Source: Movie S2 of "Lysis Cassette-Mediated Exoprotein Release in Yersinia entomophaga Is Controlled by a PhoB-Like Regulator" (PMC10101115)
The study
The authors use mutants, reporters, microscopy and transcriptomics to ask how the insect-pathogenic bacterium Y. entomophaga MH96 regulates and releases exoproteins, including its large Yen-Tc toxin complex. One focus is a phage-like gene cluster, the ALC, encoding a predicted holin (holA), peptidase (pepB) and two spanins (rz, rz1).

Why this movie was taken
To watch live cells after the cluster is switched on artificially. The cells appear to carry pAY-ALCΔrz1-opt, an arabinose-inducible plasmid with holA, pepB and rz rebuilt as non-overlapping reading frames and without rz1. The host is probably MH96, but E. coli DH10B was also used in the study and the caption does not say. Cells grown to OD 1 were induced with 0.6% arabinose, placed on agarose to limit movement and viewed within the first minute. Single greyscale transmitted-light panel, no fluorescent marker. The related figure covers 20 min; the movie's frame interval is not given and no clock is printed. Scale bar 10 µm.

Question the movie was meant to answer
What, if anything, happens to the shape, appearance and number of the cells after induction, and when?

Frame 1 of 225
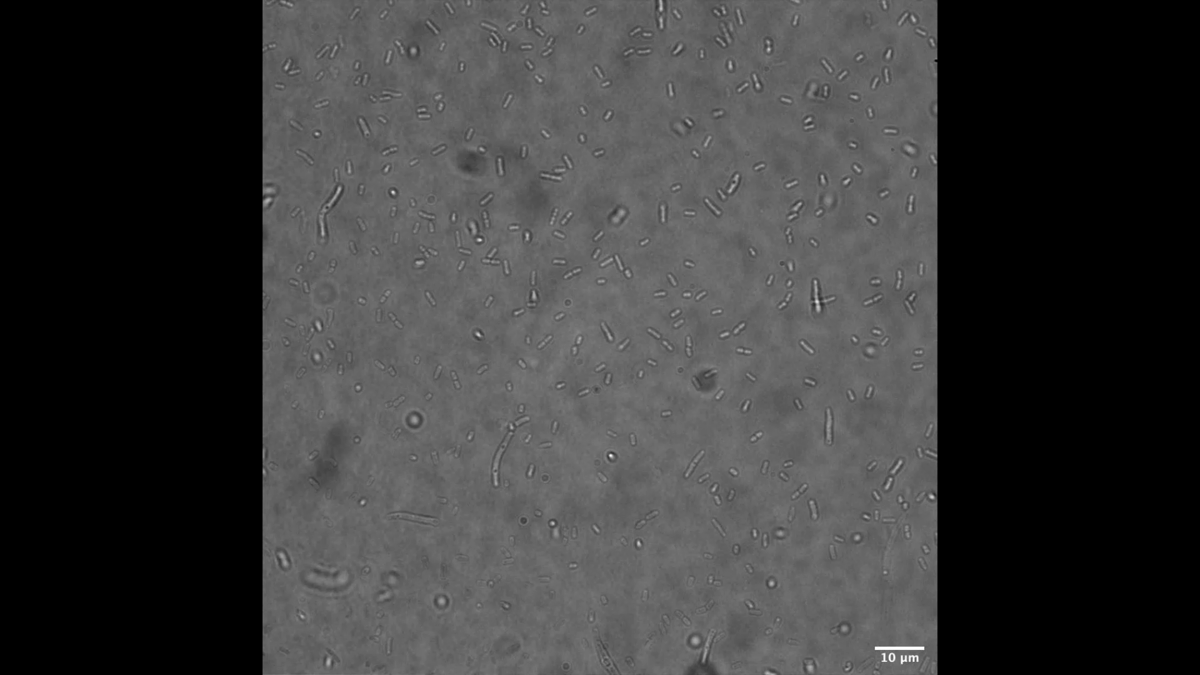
These are Gram-negative rods, whose turgid cytoplasm is enclosed by an inner membrane, a stress-bearing peptidoglycan wall and an outer membrane. The wall holds the rod shape against turgor. Arabinose should now be switching on three genes that attack this envelope in turn. In phage lysis systems, holin accumulates silently in the inner membrane, then lets a wall-cutting enzyme, here the predicted peptidase PepB, reach the peptidoglycan. Rz and Rz1 normally bridge the periplasm and disrupt the outer membrane, but Rz1 is missing here. In phage lambda, full lysis leaves pale rod-shaped ghosts, whereas spanin mutants become spheres held in by the outer membrane [PMC10865782]; Y. entomophaga cells without spanins can likewise swell into spheroplasts [PMC10847048]. So the movie can test whether these cells burst, leave rods or round up.

For now the population looks largely intact. Most cells are straight rods about 2–3 µm long with sharp outlines, and many are constricted at midcell or lie in end-to-end pairs, as expected of a recently dividing culture. A few filaments exceed 10 µm, probably from blocked division. A few pale, low-contrast outlines lie among sharp neighbours, so some cells were probably already empty at the start. The scattered round bodies could be upright or out-of-focus rods, and one frame cannot separate these. The faint rods toward one side are probably defocused.

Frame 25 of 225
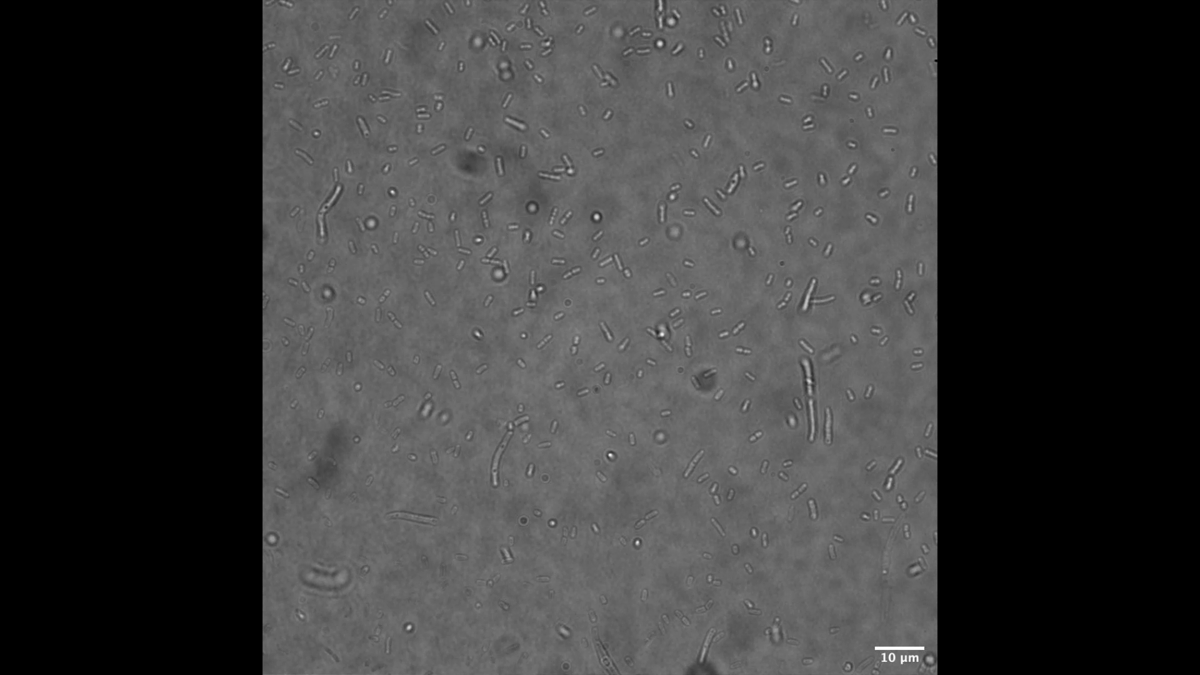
The first settled cells are already losing their dense contents, although nearly all still hold turgor. A constricted rod near the upper edge is crisp until about frame 9, and by frame 18 it is a thin, wavy outline while the rod beside it stays sharp. A second rod near the centre pales at the end of the interval above two crisp neighbours. Local fading beside sharp cells argues for leakage over a focus shift. With only two of about 300 settled positions affected, this could be early action of the induced genes or the background of dying cells that left the pale outlines seen at the start. Elsewhere *holA*, *pepB* and *rz* are presumably still being expressed, with no visible effect yet.

The main movement is traffic of unattached cells. A jointed filament about 17 µm long travels through the population without breaking, and short cells come and go between the settled ones. Drift or swimming could move them. Many round, blurred bodies are probably mobile cells tilted or out of focus, while a few fixed ones persist unchanged and remain ambiguous. Arrivals and departures therefore should not be counted as division or lysis.

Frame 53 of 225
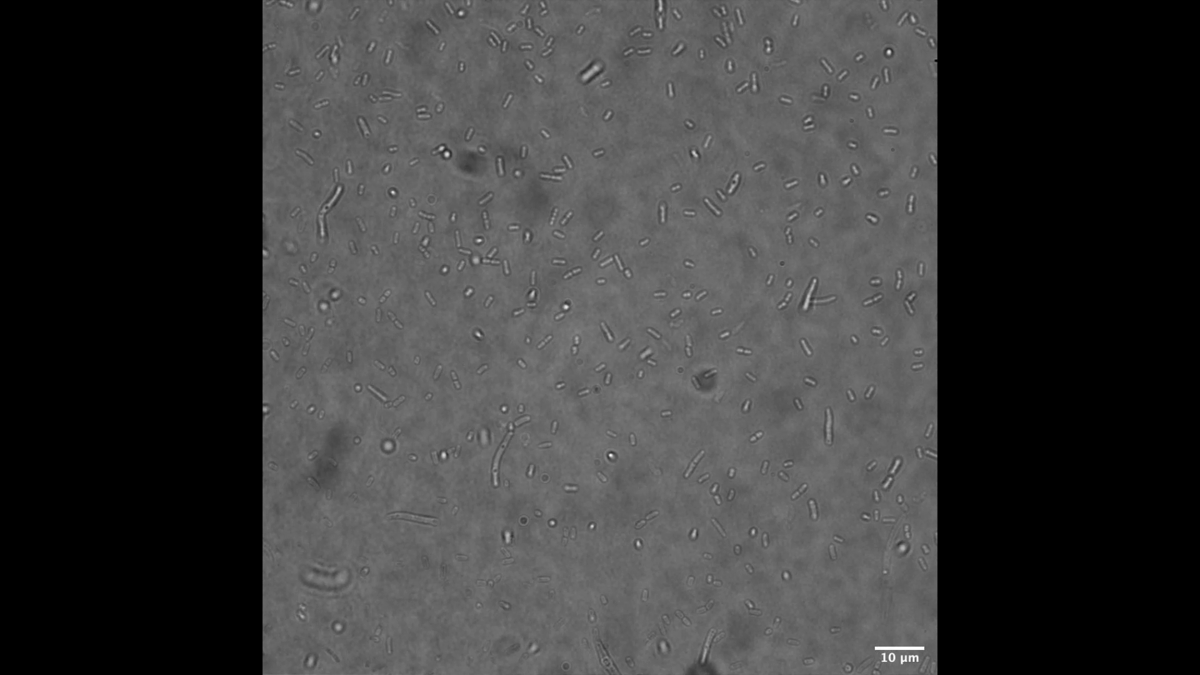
Settled cells are now emptying one at a time, about 14 more of roughly 300 in this interval, while the rest keep their length, width and outline. Near the centre, the lower member of an end-to-end pair pales from about frame 36 while its partner stays crisp, and a constricted rod fades by frame 42 but keeps its outline. Farther right, the upper of two adjacent rods pales between frames 45 and 48 beside an unchanged neighbour. The pale outlines persist, so loss of dense cytoplasm is likelier than a focus shift. The staggered timing would suit separate triggering of holin in each cell, but the movie does not report HolA, and uneven expression would look the same. At the left, an outline that was already pale at the start shrinks into a small round body, the first hint that an emptied envelope can round up.

No constricted pair clearly completes division, so the interval is probably short relative to a generation. The long jointed filament crosses between settled cells broadside, its curvature varying slightly, turns by roughly a right angle and leaves the field intact, so its disappearance is not lysis. Its sideways travel suggests that fluid flow carries it, although swimming may move some shorter cells.

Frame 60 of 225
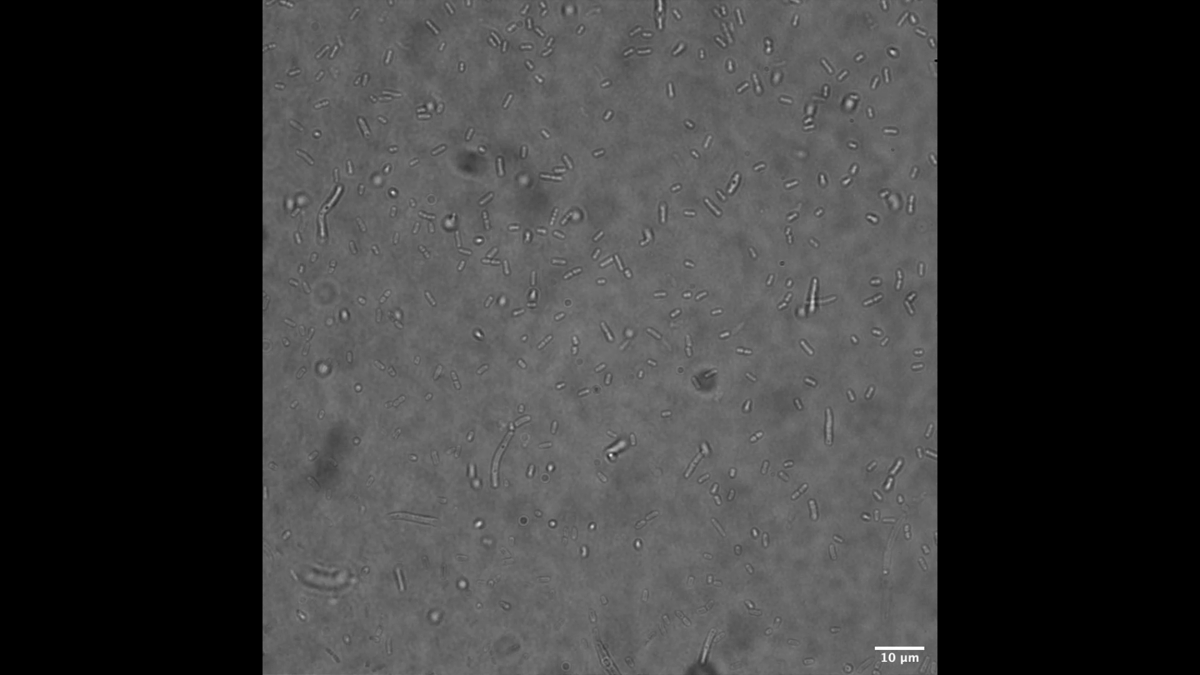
Most envelopes still hold, and emptying goes on slowly. The settled filaments and most rods and constricted pairs keep their shape and contrast. One rod near the centre begins to pale beside a crisp neighbour, and the cells that emptied earlier stay pale in place without recovering, which supports lasting loss of cytoplasm. The small round remnant at the left also persists, so it is not a passing cell.

The free cells explain many of the other round bodies. One thick rod tumbles as it crosses the population: it shortens to a round, strongly refractive profile, then appears as a rod again farther along. It was probably seen end-on, because lasting loss of peptidoglycan strength would not let a rounded cell regain its rod shape so quickly. Several neighbours, including another rod that stays intact, travel in roughly the same direction, which strengthens the case for liquid flow under the coverslip over swimming, although some swimming may be superimposed. A bright tumbling cell and a pale round remnant fixed in place are therefore different things.

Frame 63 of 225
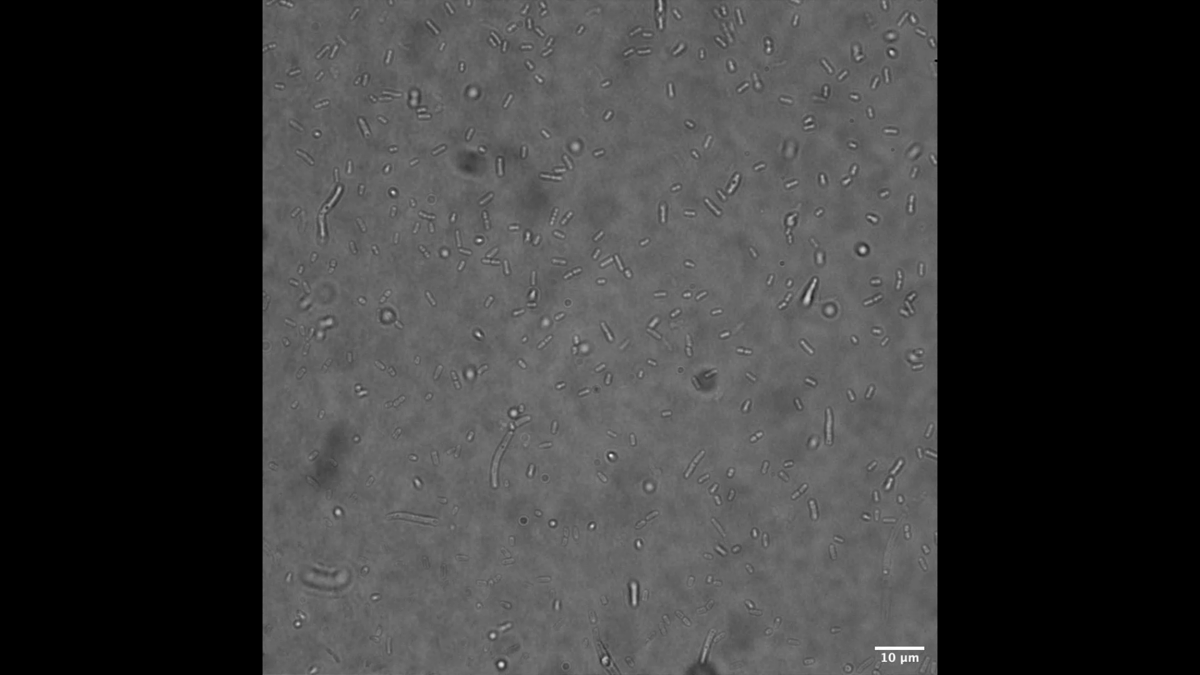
One more clear case of emptying occurs beside the long cell at the right. The short rod lying across that cell's free end loses its contrast at about frame 61 and leaves a thin, curved outline in the same place, so it emptied and was not carried away. Two other short rods, near the upper left and right of centre, also begin to pale. Most other rods, constricted pairs and the kinked filament keep their outline and contrast, and no pair separates. Leakage through a failing inner membrane would produce this, but which protein acts is not visible.

Unattached cells account for most of the movement. The thick rod travels about 30 µm further and remains a rod, while a thin, sharply focused rod moves the same way and is then lost from view. Shared direction again favours liquid flow, and it shows that a sharp outline does not prove a cell is settled. The long cell stays in place at one end while its other end swings aside, shortens and brightens. It is probably tethered at one pole and tilting out of the focal plane, since shrinkage or wall failure should not pivot the cell.

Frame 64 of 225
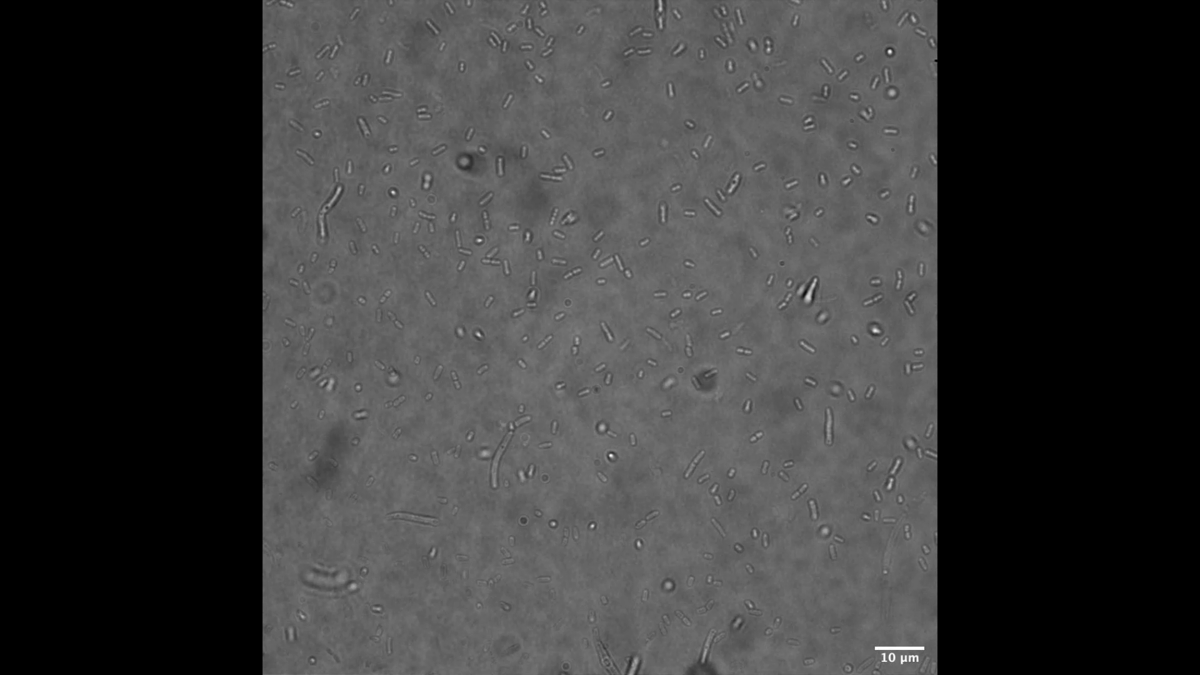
No settled cell empties abruptly in this single step. Most rods, constricted pairs and the long filaments keep their width and outline, and no pair completes division. Two cells that had started to fail continue: a rod near the upper right loses contrast in one half while its other pole stays bright and broad, and a short rod right of centre pales a little further. Loss of contents therefore can take several frames and need not affect a whole cell at once.

The liquid around them is flowing. Across the field, many out-of-focus bodies appear displaced the same way by about 12–17 µm, matching the shift of a thick rod that keeps its orientation. Swimming cells would scatter in different directions, so this strengthens the case for bulk flow. One refractive round body probably reappears downstream with an irregular profile, as a tilting cell would.

Flow probably also tests how firmly cells are attached. One short rod pivots in place, and the tilted long cell remains tethered. Short rods that vanish in this step had not been stationary before it, so they were passing cells and not losses by lysis or detachment.

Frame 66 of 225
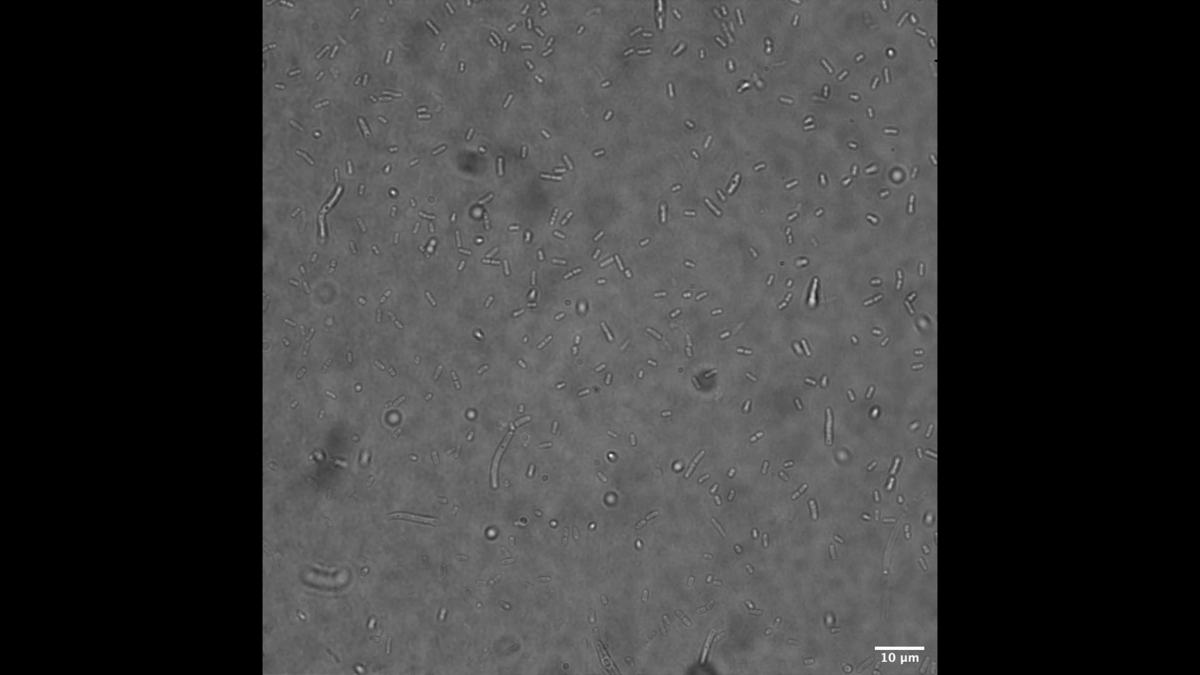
Emptying advances slightly while most settled cells hold. A short rod right of centre fades to a faint outline in place, and the rod near the upper right that was failing from one half stays pale there with one bright, broadened pole. Filaments, constricted pairs and the remaining short rods keep their width and outline, and none completes division. The remaining bright pole suggests that dense contents persist locally after much of the cell has lost them.

Flow still drives almost all the movement. Free cells shift the same way by roughly 10–19 µm. The unequal distances probably reflect faster liquid farther from the surface. All this movement falls in the last frame step, because a frame is repeated, so it gives no reliable speed.

Several settled rods that looked distorted or unusually bright regain clean outlines once blurred cells beside or above them move off, which argues that the distortion was overlap and not wall damage. One settled rod pivots as a blurred cell arrives beside it, so it is loosely anchored. The long tethered cell swings slightly but holds.

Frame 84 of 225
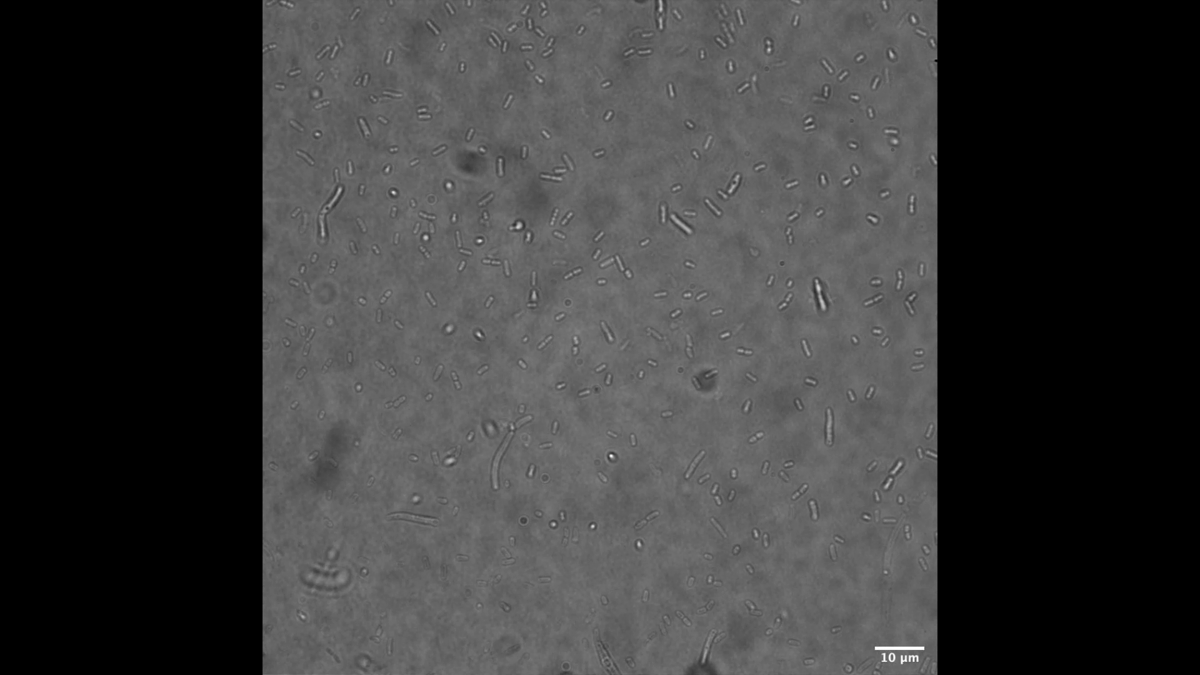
Emptying continues, with about ten more settled cells losing contrast while most of the population still holds turgor. Several stationary rods that were sharp and refractive have paled where they lie, leaving low-contrast outlines while close neighbours stay crisp. One near the upper centre becomes pale early in the interval and stays so, and another pale remnant looks shorter and rounder. Local lifting out of focus could mimic this, but repeated, lasting fading makes leakage of dense cytoplasm more likely.

The scattered timing would suit holin, which in phages triggers cell by cell at a critical level. In other work HolA also needed raised pH before PepB reached the wall [PMC10847048], so local conditions could stagger it too. The remaining outlines are mostly rods. That does not by itself reveal the missing Rz1, because complete lambda lysis also leaves rod-shaped ghosts [PMC10865782]; a rounded remnant would be the more telling sign. The images cannot show which layer fails or prove PepB activity.

Flow still carries intact cells through, including a new thick rod, and the tethered long cell swings about one end without losing contrast.

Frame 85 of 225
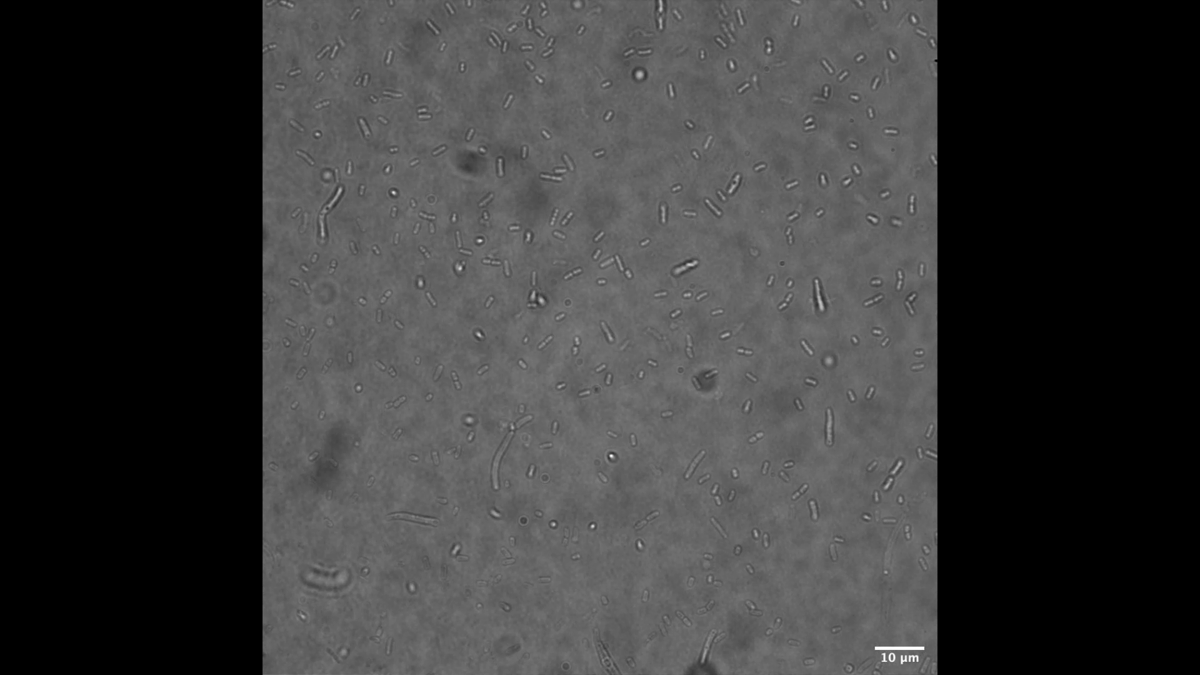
Two settled cells empty abruptly in this single step. A rod at the left, near the kinked filament, drops from a clear outline to almost nothing, and a short rod near the upper centre becomes a thin, wavy outline, joined to the ghost of a neighbour that paled earlier. Close neighbours stay crisp, so a focus shift is unlikely. Loss within one frame suits a sudden opening of the envelope, as expected of holin triggering, but the movie does not report HolA. The cells that paled earlier neither recover nor disappear, and most rods, constricted pairs and filaments keep their shape without completing division.

Flow carries the unattached cells onward. Many free bodies appear displaced the same way, mostly by about 15–18 µm, while the thick rod moves only about 9 µm and turns sharply, staying elongated. It probably lies in slower liquid nearer the surface, where shear turns it. Its departure leaves the neighbouring short rod in place. Likewise, a bright body beside the long filament moves off to reveal faint settled rods still beneath it, so its disappearance is transport and not lysis.

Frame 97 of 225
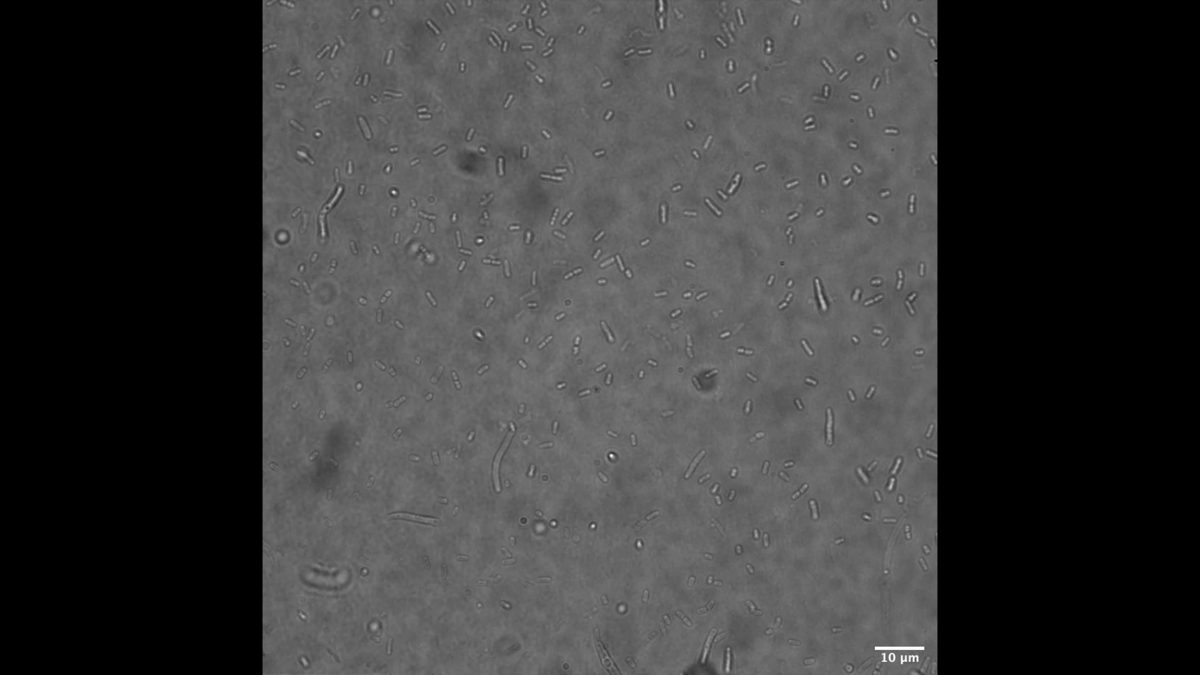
More settled cells are losing their dense contents, about fifteen in this interval. A rod lying beside an end-to-end pair thins into a faint, curved outline, and another rod near the right edge pales within one frame at about frame 91. Neither recovers, while adjacent cells at the same focus stay crisp. This strengthens leakage over a focus shift and suits each cell triggering separately, though it does not identify HolA as the cause. Most remnants stay elongated, so probably some wall or outer membrane survives. One half of an end-to-end pair below the centre instead contracts toward a rounded outline while its partner keeps its contrast, which would fit a cut wall inside an intact outer membrane.

The short segment at the end of the curved filament pales in place between about frames 84 and 90 and leaves a faint outline, so it emptied separately from the longer part, which remains. One rod near the edge now shows a bright midcell bulge, but a passing cell may overlie it, so it is only a candidate for wall failure. Some other short rods vanish without a visible remnant, so detachment remains possible. The thick free rod is swept about 80 µm and stays rod-shaped. Most settled cells still hold.

